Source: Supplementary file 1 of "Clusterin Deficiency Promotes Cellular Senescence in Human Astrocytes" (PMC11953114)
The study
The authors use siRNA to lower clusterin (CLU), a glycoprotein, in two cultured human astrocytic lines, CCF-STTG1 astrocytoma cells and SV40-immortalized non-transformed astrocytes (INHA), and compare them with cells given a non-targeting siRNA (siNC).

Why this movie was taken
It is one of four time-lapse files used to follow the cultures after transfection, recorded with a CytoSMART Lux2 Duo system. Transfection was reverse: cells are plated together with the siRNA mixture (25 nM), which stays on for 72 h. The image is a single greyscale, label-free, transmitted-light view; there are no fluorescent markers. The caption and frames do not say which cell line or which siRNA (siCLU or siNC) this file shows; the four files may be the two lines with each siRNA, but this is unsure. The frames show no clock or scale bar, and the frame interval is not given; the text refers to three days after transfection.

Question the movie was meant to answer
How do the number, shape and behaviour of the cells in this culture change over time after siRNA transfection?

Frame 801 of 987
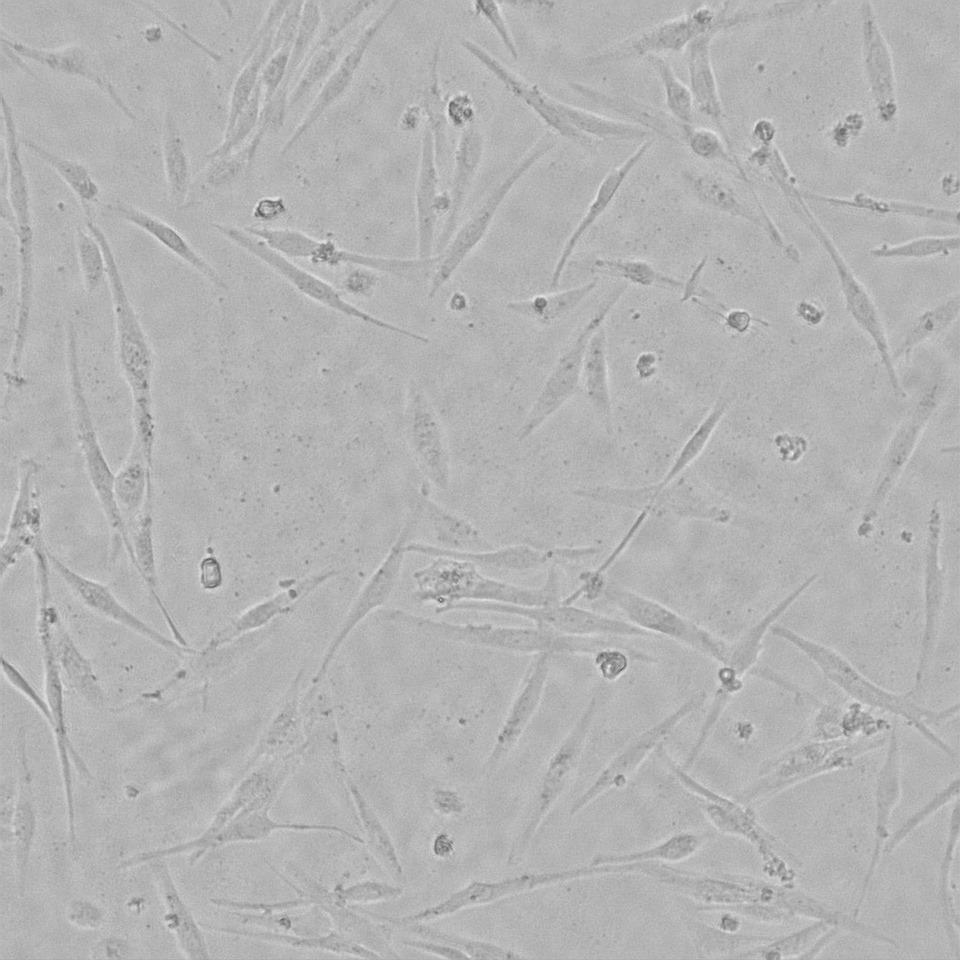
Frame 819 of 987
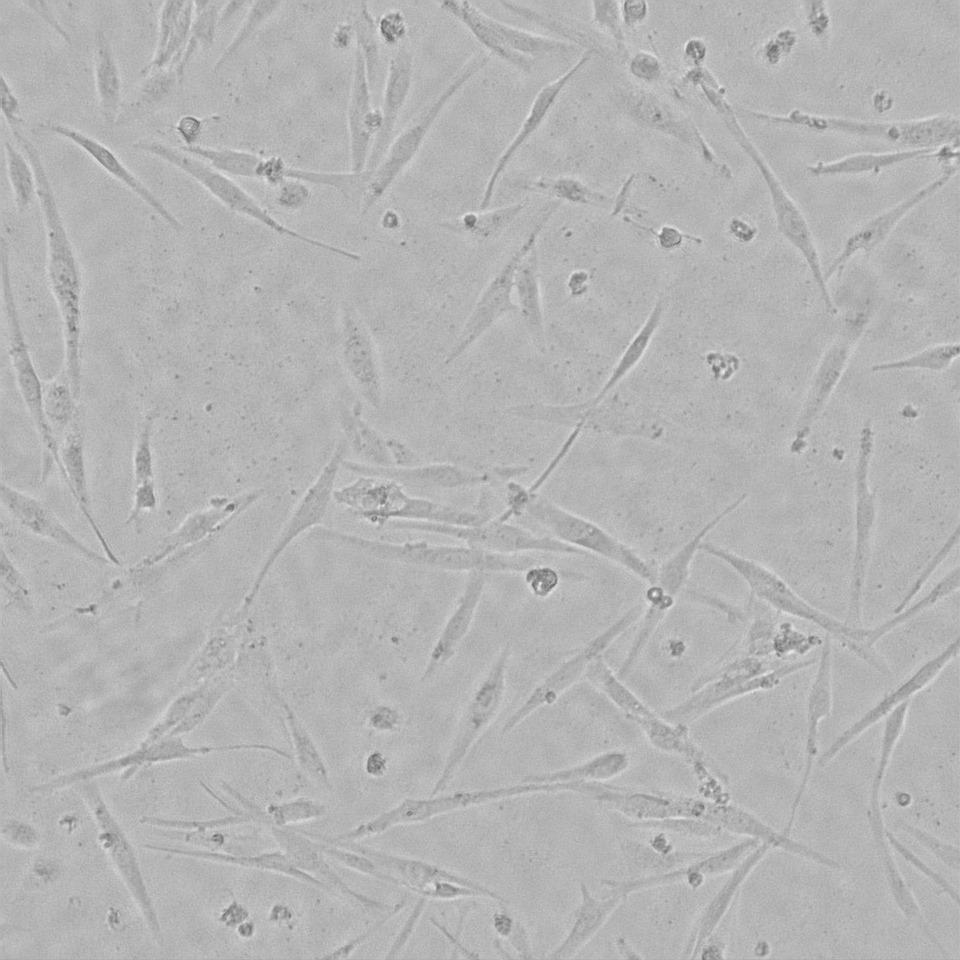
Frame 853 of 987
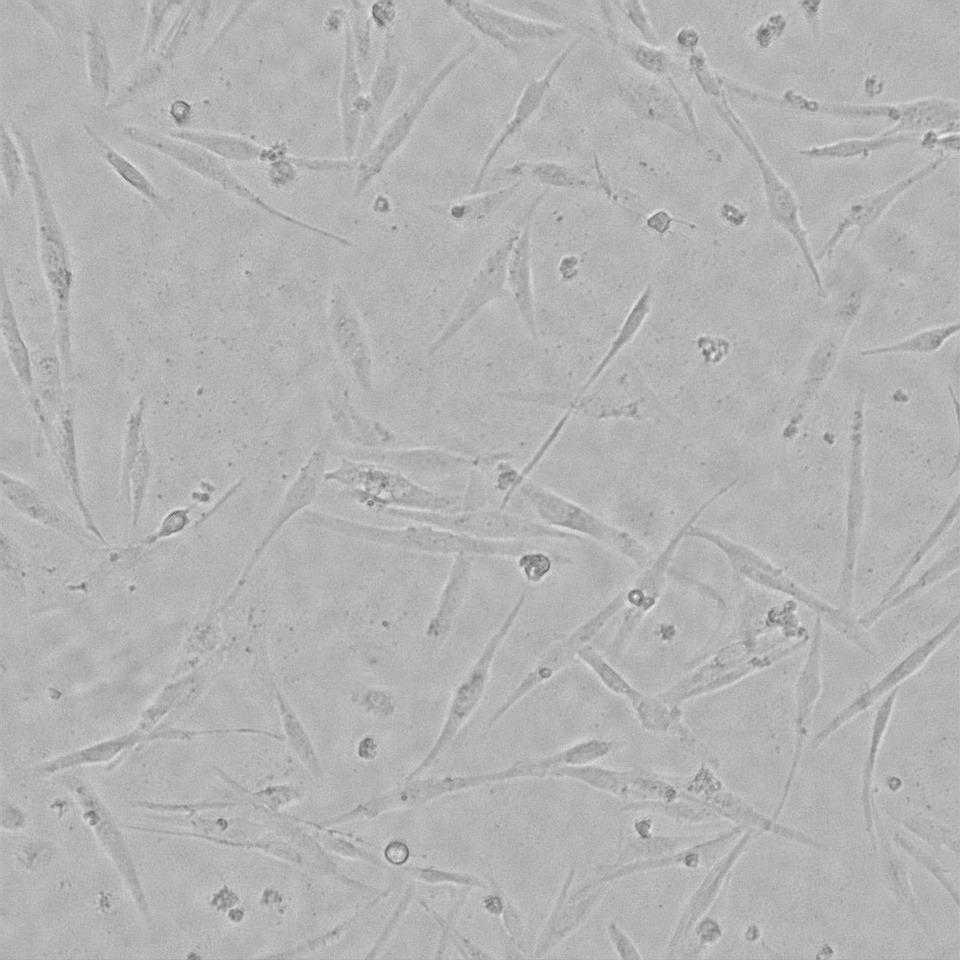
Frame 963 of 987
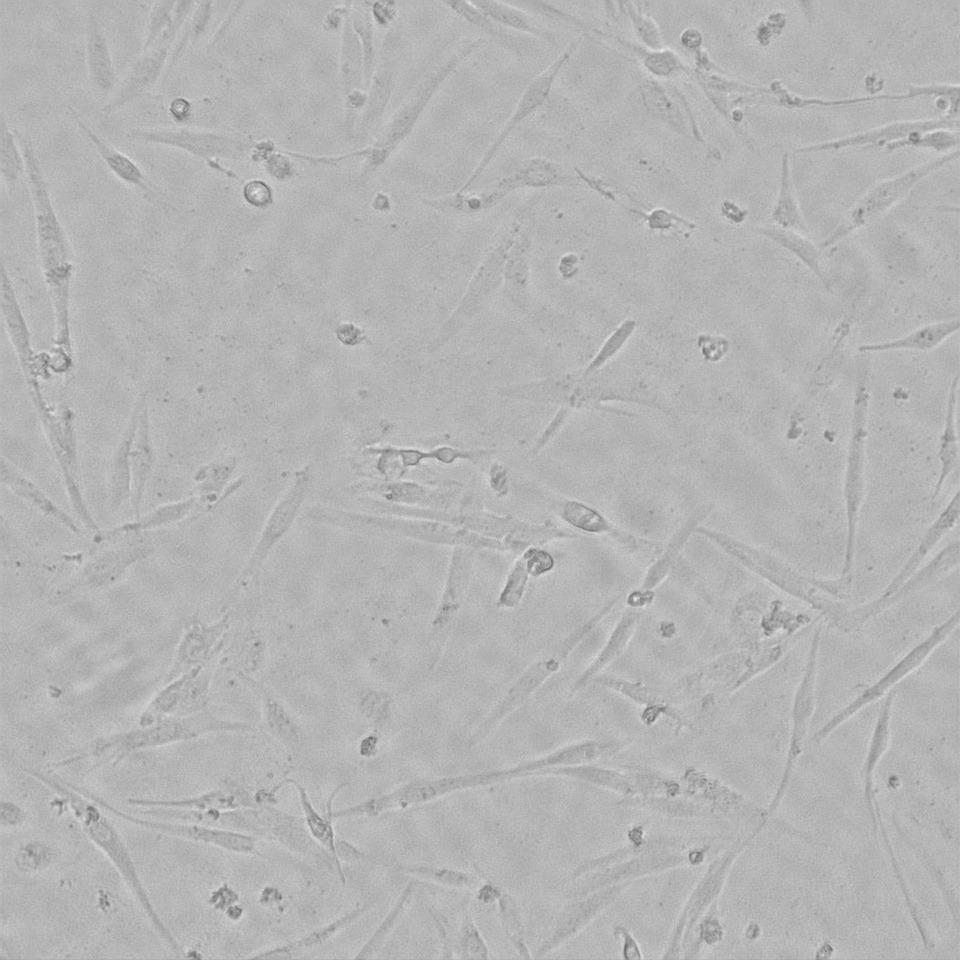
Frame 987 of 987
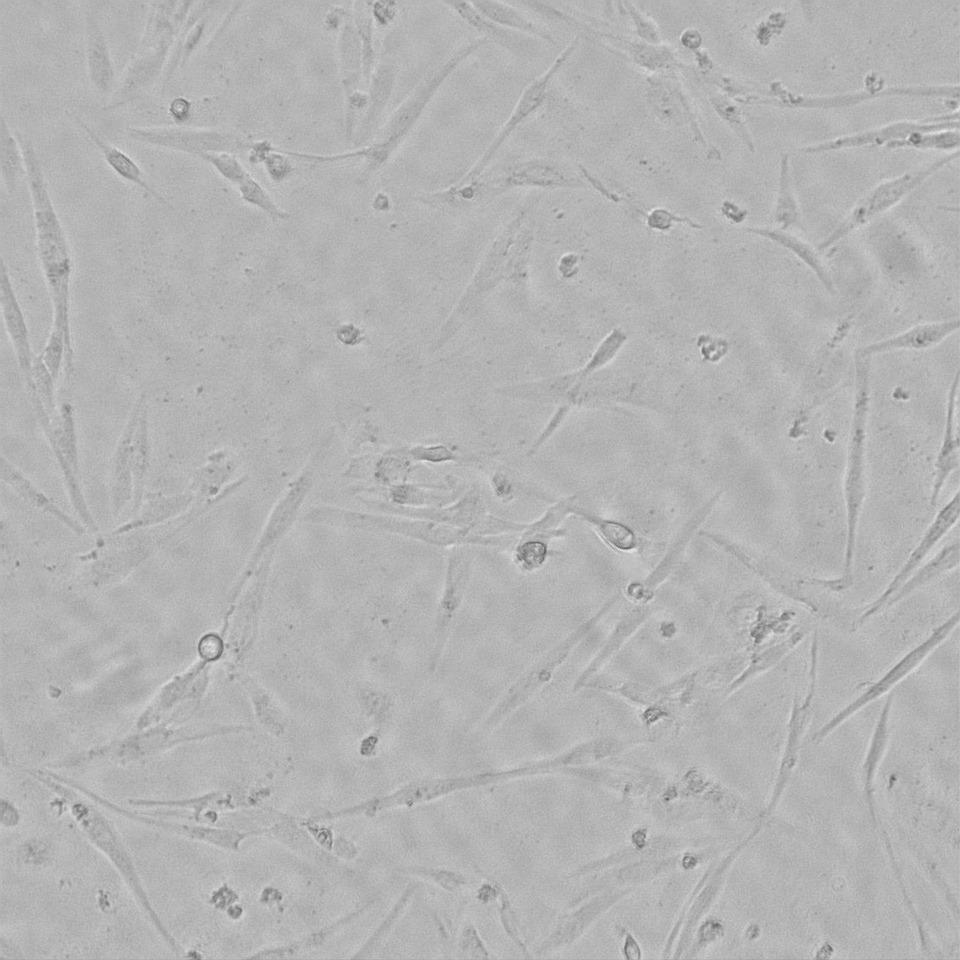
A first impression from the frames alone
Sisters lying side by side appear to stay joined by a thin crossbar long after cleavage. Seen: the mother has two lobes by frame 804 and gives two flattened, attached cells by about frame 853. From roughly frames 902 to 963 the pair looks H-shaped, with a thin refractile line running sideways between the two bodies; it is fainter at frame 987. Other daughters in this movie mostly lie end to end. Known: an intercellular bridge normally persists after furrowing until ESCRT-dependent abscission, and it is usually pulled out along the division axis. Inference: abscission may be very late or failed here, and the tether may have folded the sisters alongside each other. A new membrane nanotube, or two overlapping cell edges, could look the same.

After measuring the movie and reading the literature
Crossbar between sisters probably appears late
Two newly divided astrocyte-like cells slide side by side, and a dark line later joins them, but it could not be traced back to their division and may be granules lining up rather than a left-over bridge.

The tests that would decide this, a midbody or membrane marker and bleaching, cannot be run on a label-free movie, and the files carry no siRNA label. One measurement also went against my first reading: from frame 887 on, dark material crosses the bright seam between the sisters in 40 of 51 frames. The finding concerns one sister pair.

The division is ordinary: metaphase at 797-799, cleavage at 801-803, a bright furrow at 807-819. The sisters then slide past each other along an oblique seam and lie side by side by about 865. A dark crossbar is seen later, strongest at 933 and 957; weak frames do not exceed background.

Is it the division bridge? The seam could be scored for dark interruptions. In 12 of 12 frames at 841-851 and 859-869 it was uninterrupted, while a second pair in the same movie, dividing at 901, gave a clear dark crossing in 6 of 6 frames at 935-945. So the test can find a bridge-like body. It is incomplete: the index seam has negative readings at several frames between 821 and 885, and its upper end was not scored. Separate dark spots in the two sisters moved from 44-45 pixels apart at 841-845 to 13 at 891, although they had been 29-30 apart at 825-829. The left-hand spot came from the pole away from the furrow. The whole line was dark in 16 of 51 later frames; its gaps lie mainly over the right-hand cell.

I therefore favour granules in two touching cells coming level, at about 50%. A new contact or overlapping edge (25%) and a surviving bridge or midbody (20%) remain real options. Granule identity and continuity are untested.

Elsewhere, no similar thin crossbar was seen among about 13 recognisable divisions in three other movies, viewed at small scale. But one of two MOESM3 pairs stayed joined by a thick stalk along the division axis at 347-445, and the 901 pair keeps a stub after its crossing goes, as a midbody would. Lasting sister contact is thus not peculiar to this pair.

The paper uses the videos for growth arrest; Figs 1-4 and supplement text show no bridges. Slow abscission is already documented with markers in human fibroblasts (PMC5823655). Even the bridge reading would be one unlabelled example of a known process.

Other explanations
1) Persistent division bridge or midbody (first reader), about 20%. For: seam crossing in 40/51 frames; another pair of this movie (901) shows a short dark body across its seam at 935-955, then kept as a stub on one sister to 987, as a midbody would look; right-hand granules start near the furrow-facing tip. Against: uninterrupted seam 12/12 before; left end comes from the pole away from the furrow. Not excluded: a bridge at the upper seam end, above the scored range, where a dark band moves down from about 862 to 885 (it coincides with the left cluster).
2) New contact, filopodium or nanotube after the cells aligned, or overlapping lamella, about 25%. For: late onset, seam crossing; bar lies at the top of a round nucleus-like area. Against: ends are granules and the line breaks into dots.
3) Noise, compression or splicing alone, about 5%: strong frames exceed background; weak ones do not.

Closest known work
Nearest opened: PMC5823655 (passages): adherent human fibroblasts finish abscission in 2-3 h; after suspension about 60% divided within 9 h. Same: delayed separation in bright-field sister pairs; differs: midbody markers there, none here. PMC9730121 (passages): daughter-cell pulling puts the bridge under tension; no folded sisters in what was read. Not opened, abstracts only: PMC7994562 (midbody remnant kept by one daughter; like pair 901), PMC5719970 (human astrocyte nanotubes). What is left as new: only the side-by-side geometry in one pair. Two clusterin searches found no abscission link.

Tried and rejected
Decisive tests not possible: membrane or tubulin/midbody marker, bleaching for cytoplasmic continuity, siCLU versus siNC. Line strength alone is not diagnostic: 15-105 other structures per frame reach 90% of it, mostly processes and debris. First mitosis finder was noisy and its MOESM3/4 output cut; a second template failed, 0 divisions in 18 candidates; a ring template worked but missed the index division, its MOESM2 sheet did not return, and no frequencies are claimed. Fuller set in the main movie: 4 other divisions (669, 857 and two at 901); 669 and 857 end to end, one 901 pair with a seam crossing. 'Other daughters lie end to end' is only partly true: a MOESM2 pair lies side by side from 633 to about 773. Withdrawn from my first version: 'separate dots at 979-987' (983 is nearly continuous), 'gap at background' at the seam, and '75%'.

